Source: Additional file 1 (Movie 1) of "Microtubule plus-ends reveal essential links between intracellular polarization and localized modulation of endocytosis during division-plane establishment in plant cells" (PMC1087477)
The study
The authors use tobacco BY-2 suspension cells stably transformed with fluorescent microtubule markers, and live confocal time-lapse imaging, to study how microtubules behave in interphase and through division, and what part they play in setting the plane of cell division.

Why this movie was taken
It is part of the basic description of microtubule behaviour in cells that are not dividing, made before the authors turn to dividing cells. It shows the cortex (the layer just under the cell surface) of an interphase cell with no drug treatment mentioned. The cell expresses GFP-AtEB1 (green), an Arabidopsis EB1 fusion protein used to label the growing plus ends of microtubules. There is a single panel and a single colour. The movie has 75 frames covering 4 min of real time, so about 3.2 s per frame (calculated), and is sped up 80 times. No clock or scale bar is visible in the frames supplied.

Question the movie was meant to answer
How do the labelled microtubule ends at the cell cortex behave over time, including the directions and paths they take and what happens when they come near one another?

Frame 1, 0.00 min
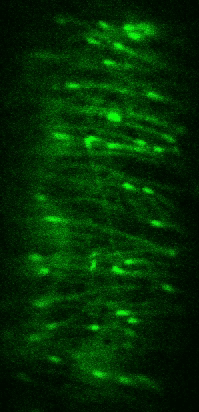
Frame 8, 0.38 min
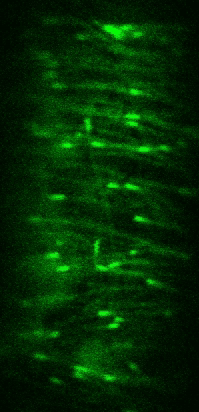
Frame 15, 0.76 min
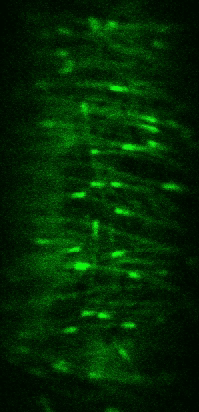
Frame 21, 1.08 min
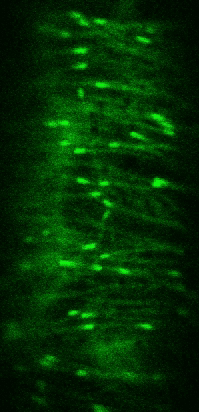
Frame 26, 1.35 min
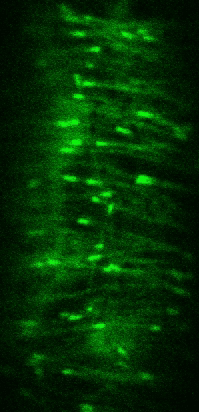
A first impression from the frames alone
The tip's sideways swing is followed by a lasting change in growth direction. Seen: before about 1.0 min the tip advances nearly along the cell axis. After it swings and meets a transverse end, it grows from 2.00 to 3.08 min on a steady course tilted about 30 degrees by eye, with its shaft curving back toward the old axis. My notes described the swing and the later crossing but not the new course. Inference: a freely moving tip may have its heading set by where it reattaches, so contact can reorient a microtubule without bundling it into the track it meets. This would be a distinct outcome between crossing and alignment.

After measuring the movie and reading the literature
Loose microtubule tip swings, then grows off-axis
In one plant cell, the front part of one lengthwise microtubule swung sideways for about 15 seconds, after which its tip grew on a course tilted about 33 degrees while its rear part stayed near its old line; what caused the turn was not tested.

What could not be tested comes first. Nothing in these files marks the membrane, depth or every microtubule, so loss and regain of attachment were not seen, and the event was followed in one microtubule of one cell: 1 of 2 longitudinal tips tracked by hand. Movies S2 and S3 could not test repetition.

The observation itself stands. The tip grows on average 4 degrees off the long axis in frames 1-19 and 32.5 degrees off in frames 38-58, still 33 degrees in frames 60-70. Between these it moves sideways by 6, -10.5 and then +18 pixels in frames 20-25, while the background shifts by no more than 0.1 pixel sideways. The sideways motion of the shaft fades to nearly nothing some 40-45 pixels behind the tip, as if the front part were loose and pivoted on its last held point. Afterwards the rear part stays within about 5 pixels of its old line and the front part is offset by 4-8 pixels where it can be read cleanly. The first reader's refuters, whole-shaft rotation and return of heading, are not met.

Several measurements weaken the proposed cause. Heading already wavered before the swing, between -5 and 19 degrees. The bend lies just where the tip crosses an older longitudinal shaft, which the reader did not note, and there the two shafts cannot be separated. One transverse end passes during the swing, and another travels with the tip and merges with it from about frame 32. The new heading is read before that merger (38 degrees, frames 25-28), so this second contact did not start the turn, but it may have steadied it. The second longitudinal tip did not swing, yet turned by 8 degrees while crossing a transverse end. So a swing followed by a new course is seen; that reattachment set the course is inference, and contact is a serious rival.

The source paper reports ends that change trajectory when supported on another polymer, and its Figure 1B seems to include this V-shaped contact, unmarked. Chi and Ambrose 2016 describe a wild-type microtubule whose growing end partly detaches, swings across others and re-attaches (PMC4715342). What remains new is the measured heading and hinge of one such event. It is a new case of a known kind.

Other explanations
1. Contact with another microtubule makes or holds the turn (about 45% as contributor, 20% as sole cause). For: the bend lies where the tip crosses an older longitudinal shaft; a left-moving comet passes during the swing; tip travels with and merges with a right-moving comet in frames 28-37, when heading is steepest (43-45); the comparator also turned 8 degrees while crossing a transverse comet. Against: the new heading is read before merging with the right-moving end; the comparator's turn is much smaller.
2. Cytoplasmic flow pushed the loose part (about 30% as driver of the swing; compatible with the best explanation). For: fast two-way motion. Against: nothing marks flow; neighbouring shafts stay put. Untested.
3. Guidance along an unseen track (about 10%). For: the paper gives over 80% guided growth and shafts are faint. Against: no line on the new course in medians of frames 1-10 or 13-22.
4. Ordinary wandering of heading, with the swing coincidental (about 10%). For: headings of 14, -5 and 19 before the swing. Against: none of these lasted, and the later course is steady.
5. Whole-shaft rotation or drift (under 5%): rear shaft sways only up to 5 px and returns; background still.
6. Swap of identity between crossing comets (about 5%): shaft stays joined to the comet by eye in frames 15-32.
7. Projection on the curved surface (under 5%): too abrupt.

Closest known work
Nearest: PMC4715342 (Chi and Ambrose 2016; passages opened). A wild-type Arabidopsis cortical microtubule shows 'partial detachment and swinging of the growing end as it grows across other MTs', re-attaches, then stalls at another microtubule and bends (Fig 4a). Same: swing during crossings, then holding again. Differs: the passages read give no heading before and after, and no hinge. Left as new: those measurements, for 1 tobacco BY-2 microtubule.
PMC5997327 (Le and Ambrose 2018; passages opened): loose endoplasmic microtubules in clasp-1 bend, swing and wave. Different array and mutant.
PMC11811878 (Jacobs 2025; passages opened): curved growth modelled as deflections; cites linker spacing and bending before anchoring as a possible influence on orientation. Concept only.
PMC1087477 (source; opened): reorientation of ends supported on another polymer.
PMC2575154 (Ambrose and Wasteneys 2008) and PMC2808237 (Allard 2010): not in the open collection, so untested; either may already hold this behaviour.
PMC4790857: search opening only.

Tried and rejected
Tracker settings 1 linked noise (179 false axial tracks); settings 2 found nothing even in the main movie; settings 3 recovered the known tips but failed in S2 and S3. A third main-movie track with an apparent turn (frames 33-63) runs through a hazy patch with several comets and was discarded as unreadable. The other axial tracks of a check were not checked by hand. My impression that the tip turned back to the axis after frame 60 was not borne out (33-35 degrees). The earlier claim of a 5-10 px lasting offset is narrowed to 4-8 px at y=220, because the older shaft overlaps the readings at y=208-214. Comet angles in frames 32-37 are of merged blobs and were not used. Scale from Figure 1B is uncertain, so pixels are used.

